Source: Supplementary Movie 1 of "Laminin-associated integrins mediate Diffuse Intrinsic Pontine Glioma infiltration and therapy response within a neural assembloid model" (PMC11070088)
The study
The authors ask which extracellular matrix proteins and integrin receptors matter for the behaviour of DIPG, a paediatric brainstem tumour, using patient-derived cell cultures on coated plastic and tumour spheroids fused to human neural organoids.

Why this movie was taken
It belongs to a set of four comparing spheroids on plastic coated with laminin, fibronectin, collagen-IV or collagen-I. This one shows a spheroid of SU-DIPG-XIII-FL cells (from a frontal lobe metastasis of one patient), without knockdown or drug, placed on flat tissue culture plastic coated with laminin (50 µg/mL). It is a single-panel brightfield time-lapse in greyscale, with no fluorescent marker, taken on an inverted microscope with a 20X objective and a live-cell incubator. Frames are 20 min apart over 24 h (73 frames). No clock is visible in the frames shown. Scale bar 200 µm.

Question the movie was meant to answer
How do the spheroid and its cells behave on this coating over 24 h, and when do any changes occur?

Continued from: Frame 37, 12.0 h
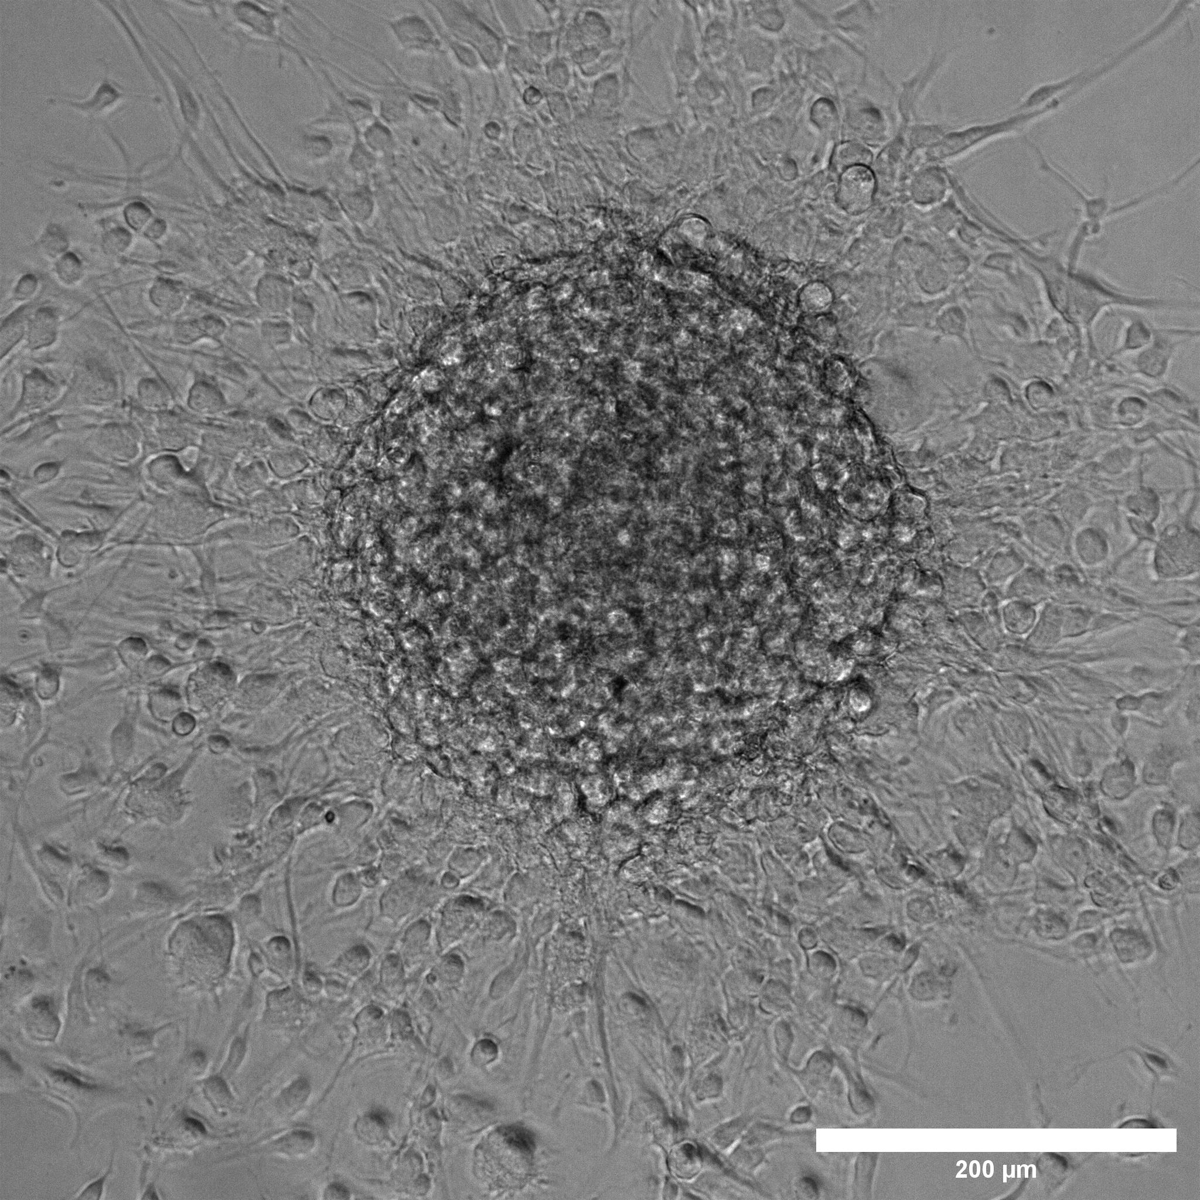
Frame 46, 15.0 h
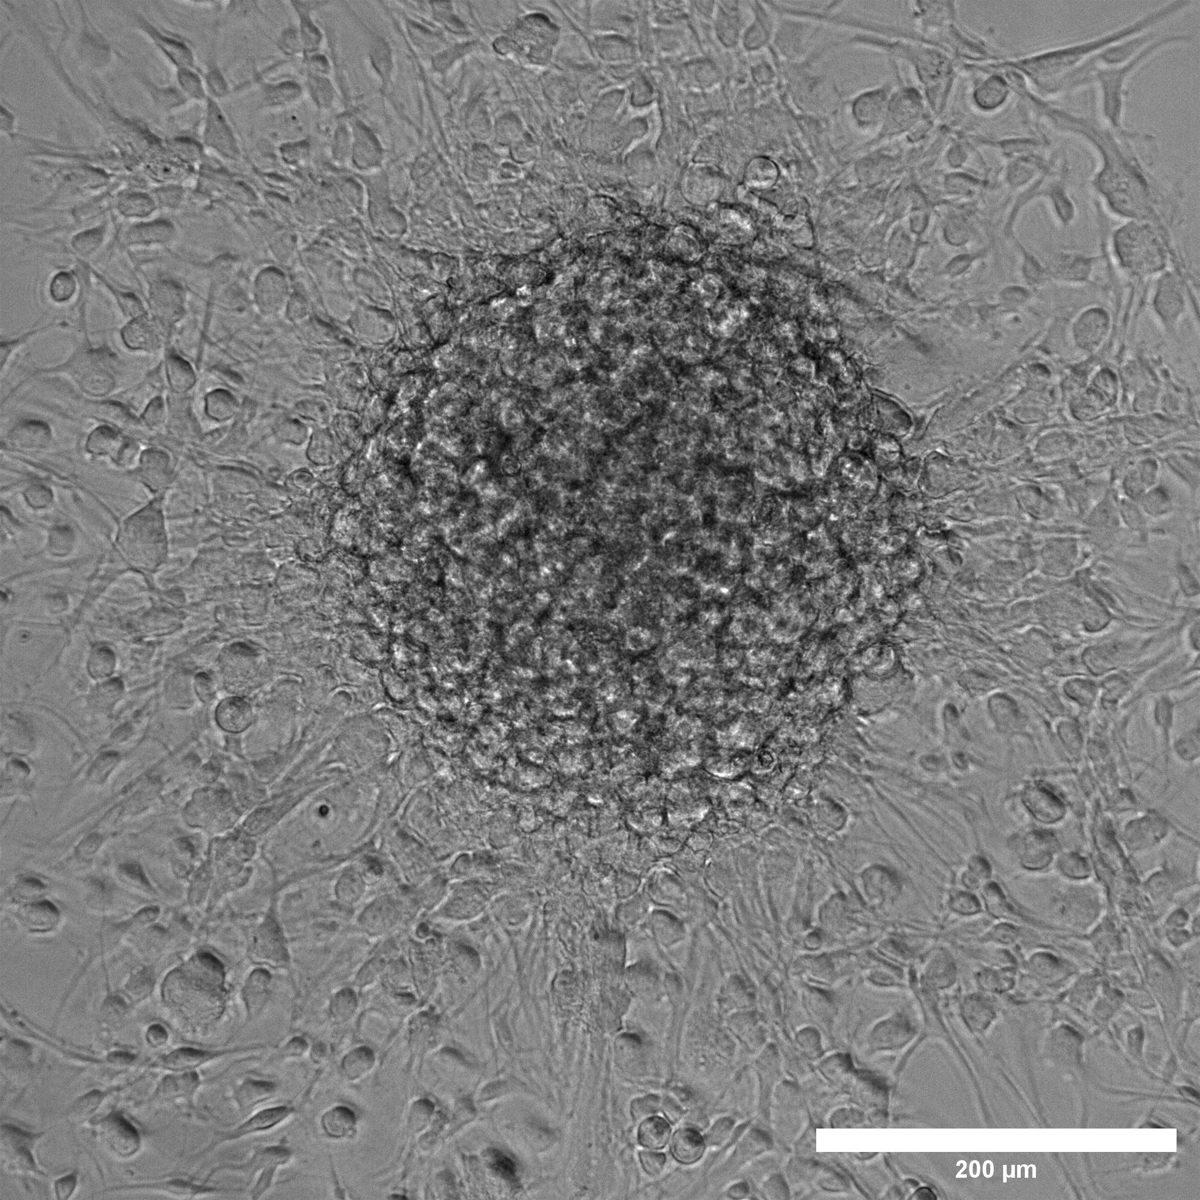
Emigration continues, and the glioma cells have closed nearly all the space that was still open in view. The bare patch on the lower right flank has shrunk from nearly 30% of that area to about 2%, and the upper right one from about 40% to just over 10%, as bodies and processes moved into them. Cells probably redistribute wherever laminin is open.

Outside the core, some cells now form chains running across the radial direction, with processes along or touching their neighbours. This supports contact guidance overtaking outward bias, though cells may merely share a path. A large granular cell moved only about 20 µm, so uneven motility persists.

Two equally sized round cells lie side by side in the outer halo, where I saw one at 12 h. The second took shape at about 13.3 h among flatter bodies already touching the first, which neither furrowed nor shrank; a neighbour rounding up beside it is therefore likelier than division. The rounded halo cell that was creeping inward has rejoined the core's rim, so traffic is not only outward.

The core is still near 330 µm, with a ragged edge. Its dark spot is fainter than at 12 h but keeps its place, so it is probably partly hidden by shifting cells or focus.

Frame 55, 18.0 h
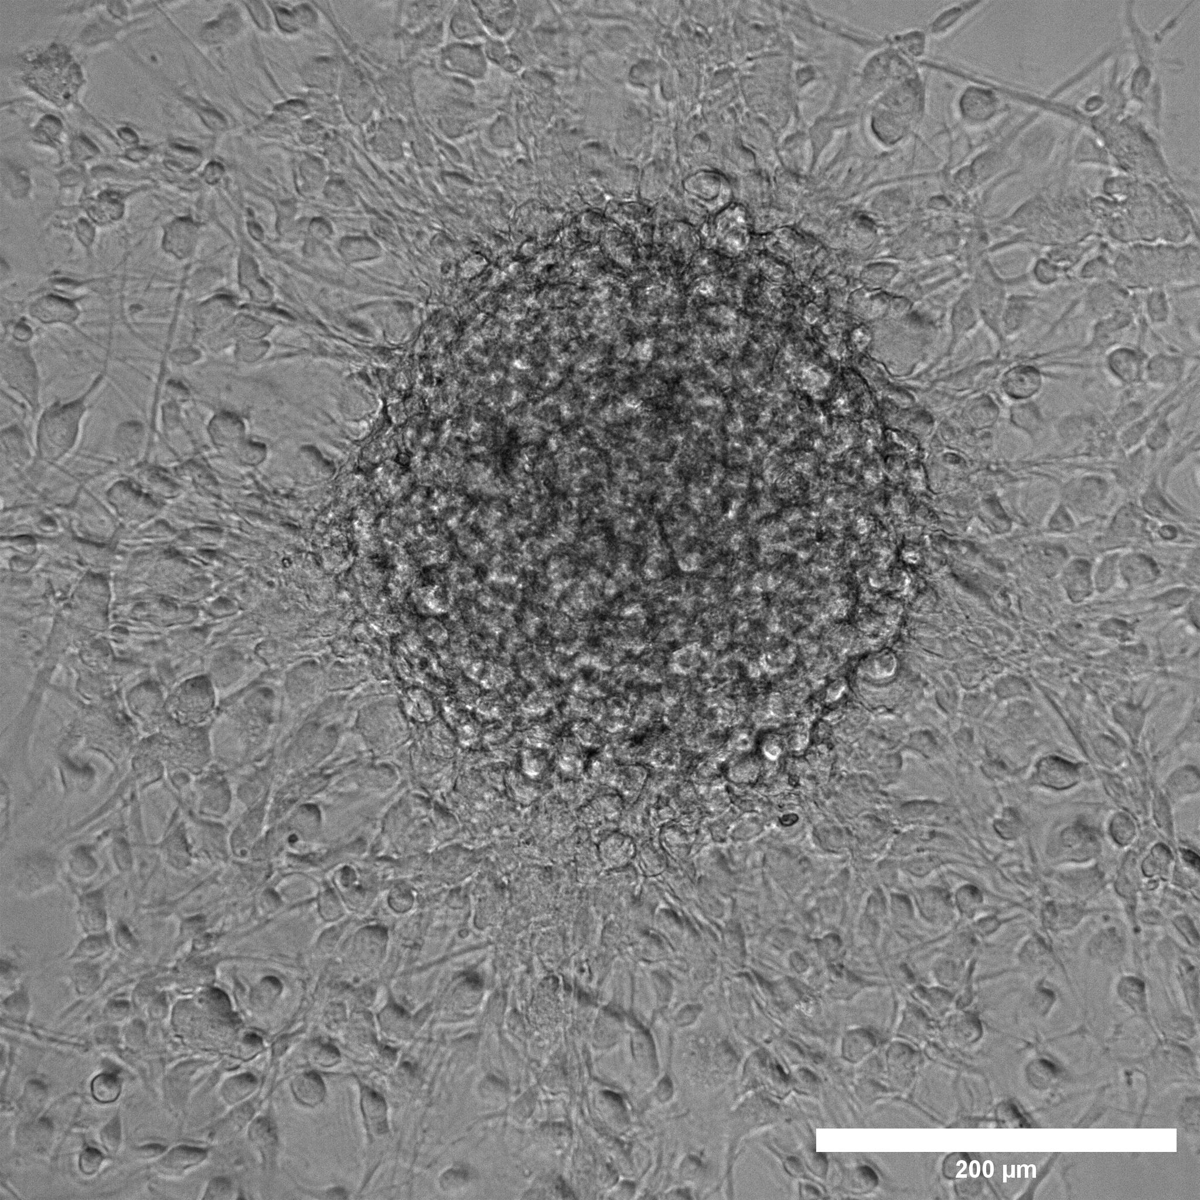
The glioma cells continue to exchange places on laminin while the core hardly changes, so emigration has settled into a steady phase. Bare laminin has held at only about 2-3% of the visible area outside the core since 15 h, and broad, granular cells now occupy much of the gap at the upper right. Small clear areas open and close, as expected if cells redistribute rather than advance as a sheet.

At the upper right, a process strand lies almost straight for over 150 µm. The straightness suggests tension between anchored cells, probably from actomyosin. One large granular cell has moved only about 15 µm.

The two round cells stayed together for more than 2 h and slid outward with their neighbours to the edge of the field by about 16 h, so their fate can no longer be followed. A rounded rim cell persists.

The core remains about 330 µm wide, with a mostly well-defined edge. The dark spot within it is distinct again, clear by 17.3 h, in the same part of the core as before, so it is probably one lasting feature: a cleft, dense packing or dying cells.

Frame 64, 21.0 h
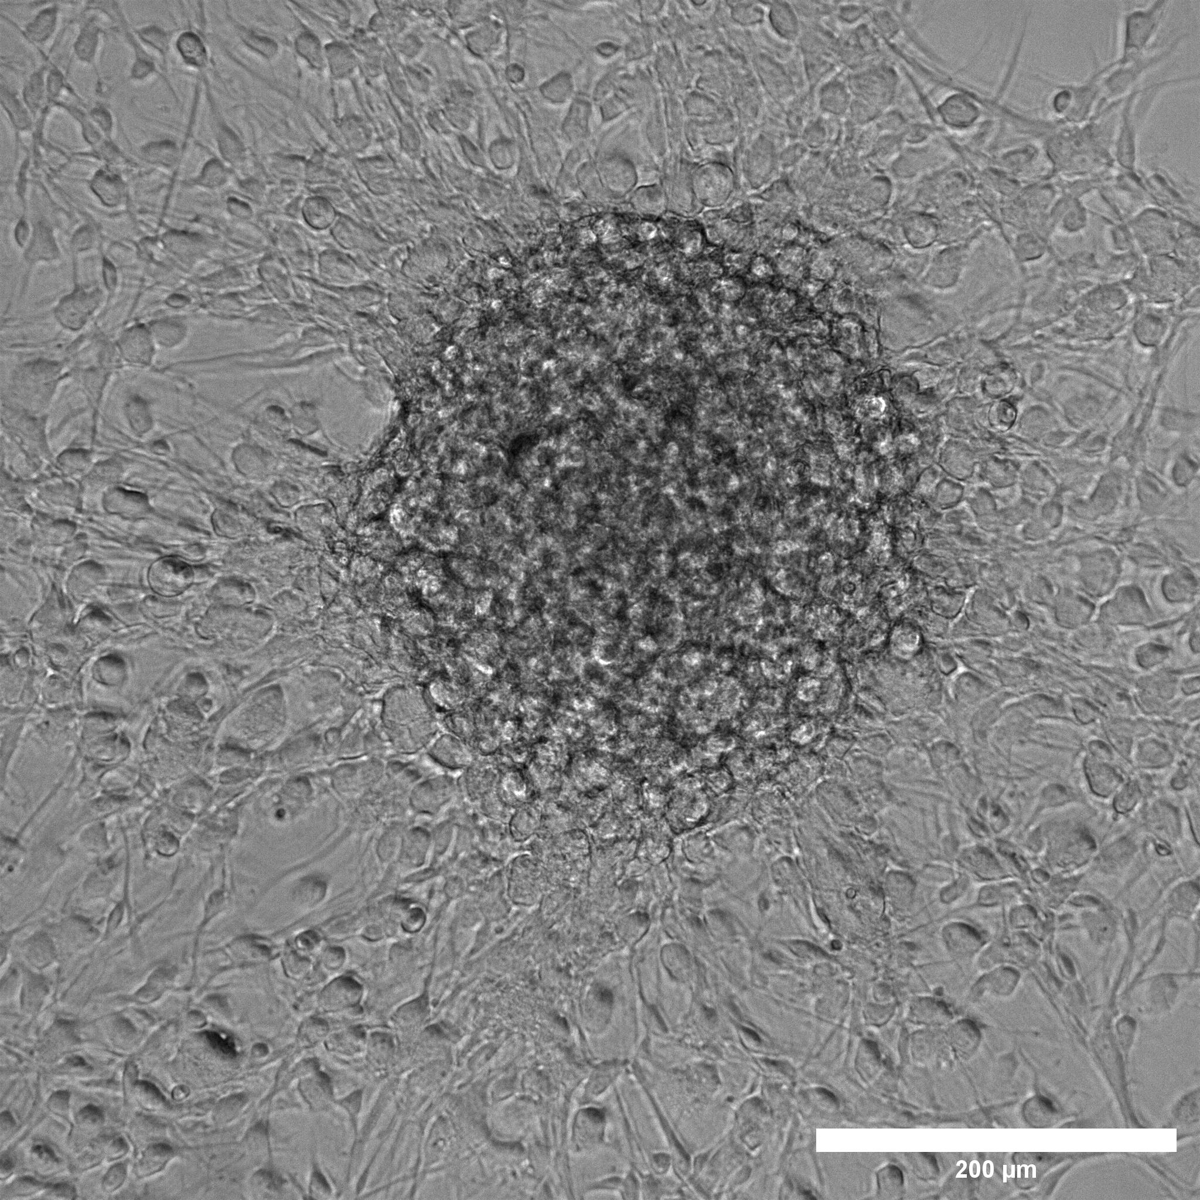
The glioma cells keep trading places on laminin, and the steady phase persists, but the rim of the core now changes unevenly. On the left flank, the rim has acquired a small concave notch, clear by about 20 h, facing nearly cell-free laminin. Just below it, processes and cell bodies still converge on the core in a dense radial bundle. Probably cells there left faster than the core replaced them, or bundled migrants pull the neighbouring rim out of shape. On the lower side, rounded cells bulge loosely outward, yet overall width stays near 325-330 µm, so cohesion holds.

At the upper right, an open patch has changed shape more than size, and the once-straight strand bordering it now curves toward the core. It may still be under tension, if side attachments pull it inward.

The core's dark spot has persisted throughout and become more compact, making a passing focus change unlikely; its cause remains unclear. A rounded cell also remains undivided at the lower right rim.

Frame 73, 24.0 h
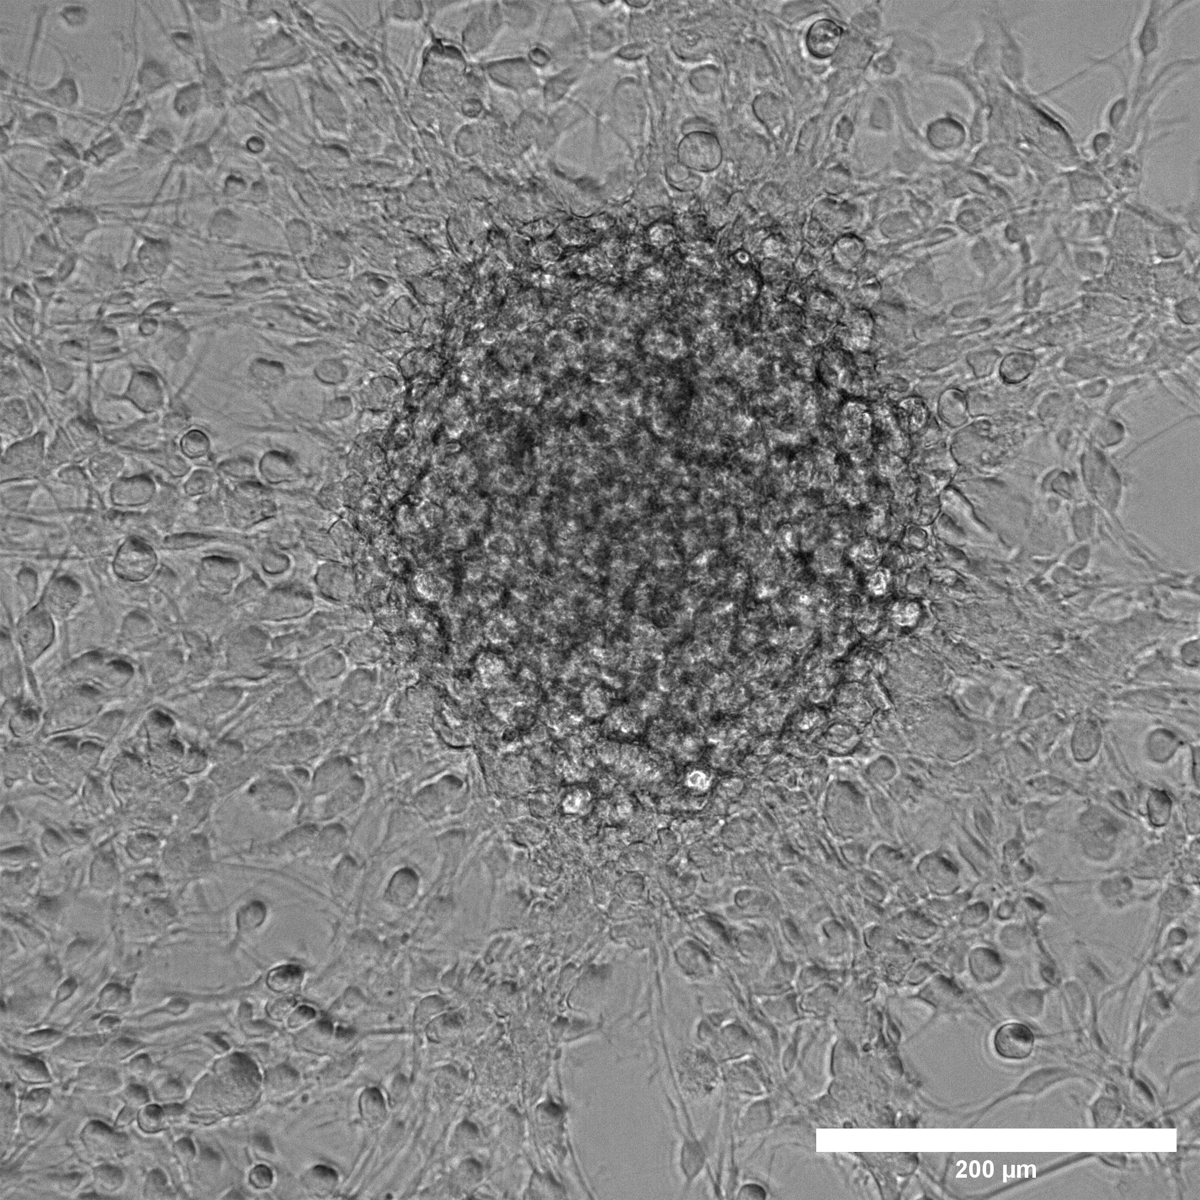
The glioma cells keep redistributing on laminin, and the core has largely repaired the dent in its rim. The left-flank notch was still open at 22.7 h; between 23 and 24 h rounded cells and processes moved into it until the rim lay nearly straight, probably by sliding within the core or returning from the halo, so the notch was a temporary imbalance rather than the start of break-up. Some thinly occupied laminin remains beside it. Below the core, migrants have drawn aside to leave a nearly bare lane, while cells and thin processes have entered the open patch at the upper right.

A large, smooth cell in the lower right halo has stayed round since about 22.7 h; mitosis is possible, but no division is visible. The long-lived rounded rim cell now looks brighter and more irregular, perhaps dying. The core's dark spot has become more diffuse but keeps its place, which leaves a cleft, dense packing or dead cells all possible.

After 24 h the core is still near 325-330 µm wide: cells were already leaving within the first hour and kept dispersing, yet cohesion has held the remaining ball together.

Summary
DIPG spheroid behaviour on laminin reflects a contest between cohesion within the ball and traction on the coating. Rim cells extend processes, probably anchor them through laminin-binding integrins, and pull their bodies outward by actomyosin contraction; none of these molecules is visible here. At 0 h the ball was intact and about 290 µm wide, with short processes, thin lamellae and at least two cell bodies already on the plastic. By 1.0-1.3 h more than twenty cell bodies had emerged, and by 3 h a halo surrounded the core, with leaders 170-180 µm out. By 6 h well over a hundred cells were out, and leaders on several sides had reached or left the field. Cells then filled the view: bare laminin outside the core fell from about a third of the area at 6 h to about 3% at 15 h and stayed there, while loosely connected individuals kept opening and refilling gaps, often aligned along one another's processes. The core widened by about 10%, mostly by 3 h, probably by flattening, and then stayed near 320-330 µm. It became more ragged, and a dent seen near 21 h largely refilled after 23 h, but it never dispersed.

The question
On laminin, the spheroid sheds many migrating cells in all directions while its core remains cohesive. The movie answers this clearly for one spheroid. Processes and the first exits are present at 0 h, migration is established by 1.3 h, a full halo exists at 3 h, the visible field is nearly covered by 15 h, and later frames show continuing rearrangement around a nearly constant core.

The companion movies give context, each for one spheroid. On fibronectin the ball put out separate processes and released only a few cells in 24 h, and on collagen-IV no cells spread out. On laminin plus fibronectin, α6 or β1 knockdown spheroids stayed rounded without a halo, whereas the scrambled control spread, more as a cohesive sheet than as here. This fits α6β1 mediating attachment to laminin.

Other points are answered only partly. Final migration distance and late speed are lost once leaders exit the field. Cells leaving cannot be separated fully from cells dividing in the halo, and core height is unseen. This movie alone cannot show that laminin or a particular integrin causes the migration.

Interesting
1. The core's centre shifts by roughly 75 µm over 24 h, about 40 µm by 6 h and 55 µm by 9 h, toward the upper right and away from its earliest broad lamellae. Marks on the plastic moved less than about 3 µm over the first 7-10 h, so stage drift does not explain the early shift; later the marks are covered. Unequal traction around the rim could move the whole ball, though unequal flattening may contribute. Traction force microscopy would test this.

2. Large, granular, spread cells move only about 10-25 µm in most 3 h intervals, whereas early leaders covered 60-90 µm/h. The difference is clear, but whether it reflects a distinct, senescent or polyploid state is a guess. Single-cell tracking with DNA content, senescence and lineage markers could decide.

3. Processes exceeding 100 µm link or guide neighbours, and one strand stayed straight over 150 µm at 18 h. They may be tracks under tension or tumour microtubes, which connect cells in other gliomas and have been proposed for DIPG (PMC7020612). Contact is likely; coupling is unproven. Membrane labelling, laser cutting and calcium imaging would distinguish these.

